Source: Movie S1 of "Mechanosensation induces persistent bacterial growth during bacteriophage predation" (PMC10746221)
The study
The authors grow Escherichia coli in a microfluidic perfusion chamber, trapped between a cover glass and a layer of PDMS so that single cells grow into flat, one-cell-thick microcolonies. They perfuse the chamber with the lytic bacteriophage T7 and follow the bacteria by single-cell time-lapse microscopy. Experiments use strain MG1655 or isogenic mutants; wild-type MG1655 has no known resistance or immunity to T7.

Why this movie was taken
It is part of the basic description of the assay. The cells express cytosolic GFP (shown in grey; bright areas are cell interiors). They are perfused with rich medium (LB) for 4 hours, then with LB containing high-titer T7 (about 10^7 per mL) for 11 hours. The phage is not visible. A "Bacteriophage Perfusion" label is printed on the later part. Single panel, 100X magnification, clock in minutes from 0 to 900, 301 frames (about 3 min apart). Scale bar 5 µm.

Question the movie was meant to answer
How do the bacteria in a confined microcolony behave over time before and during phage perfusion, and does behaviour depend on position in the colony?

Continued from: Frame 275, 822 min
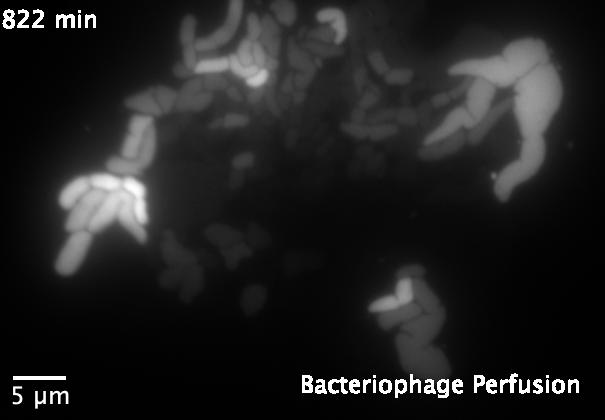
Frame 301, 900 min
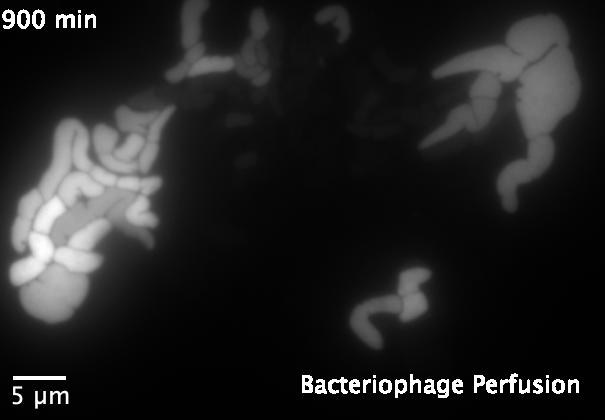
After 11 hours of T7, the clone ends as a few separate lineages, some still growing. The left clump has more than doubled its area, about 2.4-fold, and roughly doubled its cell number in 78 min without a visible burst. Infection would normally have finished within that time, so chance escape, which I left open at 822 min, is now less likely there than inherited protection. Whether that reflects a reversible state or a mutation in this sublineage is not resolved.

Shape control remains uneven: the clump's outer chain buckled into a hairpin while inner cells divided, and the lower rod divided by 849 min but its end cell then swelled to about 6 µm across, as growth outpaced septation. The right arm enlarged with few new septa.

Losses continued: a curved upper rod vanished between 828 and 831 min, probably through lysis, while dim inner and lower-right cells faded gradually. One long bright cell inside the left clump began dimming at about 876 min and was still fading at 900, in place and with its outline intact. That resembles the slow draining of flank cells before 534 min, so envelope leakage is likely and infection cannot be excluded; flattening is an alternative.

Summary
*E. coli* grown under PDMS forms a flat clone whose cells push, bend and flatten one another. From two sisters, the clone doubled about every 35 to 40 min to roughly 110 cells by 222 min. Growth then concentrated at the rim.

T7 arrived at 240 min. The first loss, an outer rod, came by 261 min, and most of the rim was stripped by 270; a neighbouring clone at the field's edge was largely gone by 279. Abrupt GFP loss, with some specks left behind, fits lysis. Killing then moved inward unevenly and slowed, leaving a small core by 354 min. The last abrupt loss was at 381 to 384.

Several core cells regrew under phage, fastest after 429 min. One flank died between 516 and 534 min, one cell at once and its neighbours by slow draining of GFP. Other lineages divided for roughly 200 min without a clear burst, while their centre dimmed relative to the rim. A second collapse began at 735 to 738 min, peaked between 750 and 768 and ran to about 798, yet a few lineages remained at 900 min, some still growing. Protection was probably inherited for several generations, then lost in many cells.

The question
The movie answers the time course clearly and the role of position partly. The clone grew, largely lysed, regrew under phage, and partly collapsed again (0, 255, 354, 645 and 900 min). In the first attack, position mattered: the rim died first at 261 to 270 min, and survivors came from the interior (354 min). The rule was not strict, since one central cell darkened by 270 min and others died inside. Later, inner cells faded while some outer lineages persisted (900 min). Position also varied with growth rate, crowding and probably phage access, so this clone cannot identify the cause. The sequence itself is not unique to it: in the study's low-magnification movie, most cells across the chamber vanish within about 40 min, scattered survivors expand until about 120 min, and then many of those colonies disappear.

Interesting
Protection seems heritable but temporary: related cells grew through many T7 latent periods before many died, and colonies in the second movie also grew and then died. A reversible envelope state is one guess; loss of LPS-core genes and colanic acid overproduction both protect against T7 in other work (PMC7553319). I am moderately confident of the pattern, but not of the mechanism; phage mutants are possible. Recover and sequence survivors and phage, test adsorption after phage-free growth, and image a capsule-gene reporter.

Regrowing cells became swollen, pronged or branched, one about 6 µm across, so growth outpaced septation. I am confident of the shapes, but confinement or envelope stress could cause them. Compare a phage-free clone of equal age and deeper chambers, with labelled FtsZ and MreB.

Many cells faded over tens of minutes instead of bursting, mostly inner ones but also cells touching a burst at 519 to 534 min. Leakage after infection, abortive infection, starvation or bleaching could explain this. The display is scaled to the brightest cell in each frame, so only fading relative to neighbours counts; by that test it is real and distinct from abrupt lysis, but I am unsure these cells died. Add a membrane-permeability dye and a T7-driven reporter, with unscaled images and phage-free and reduced-illumination controls.

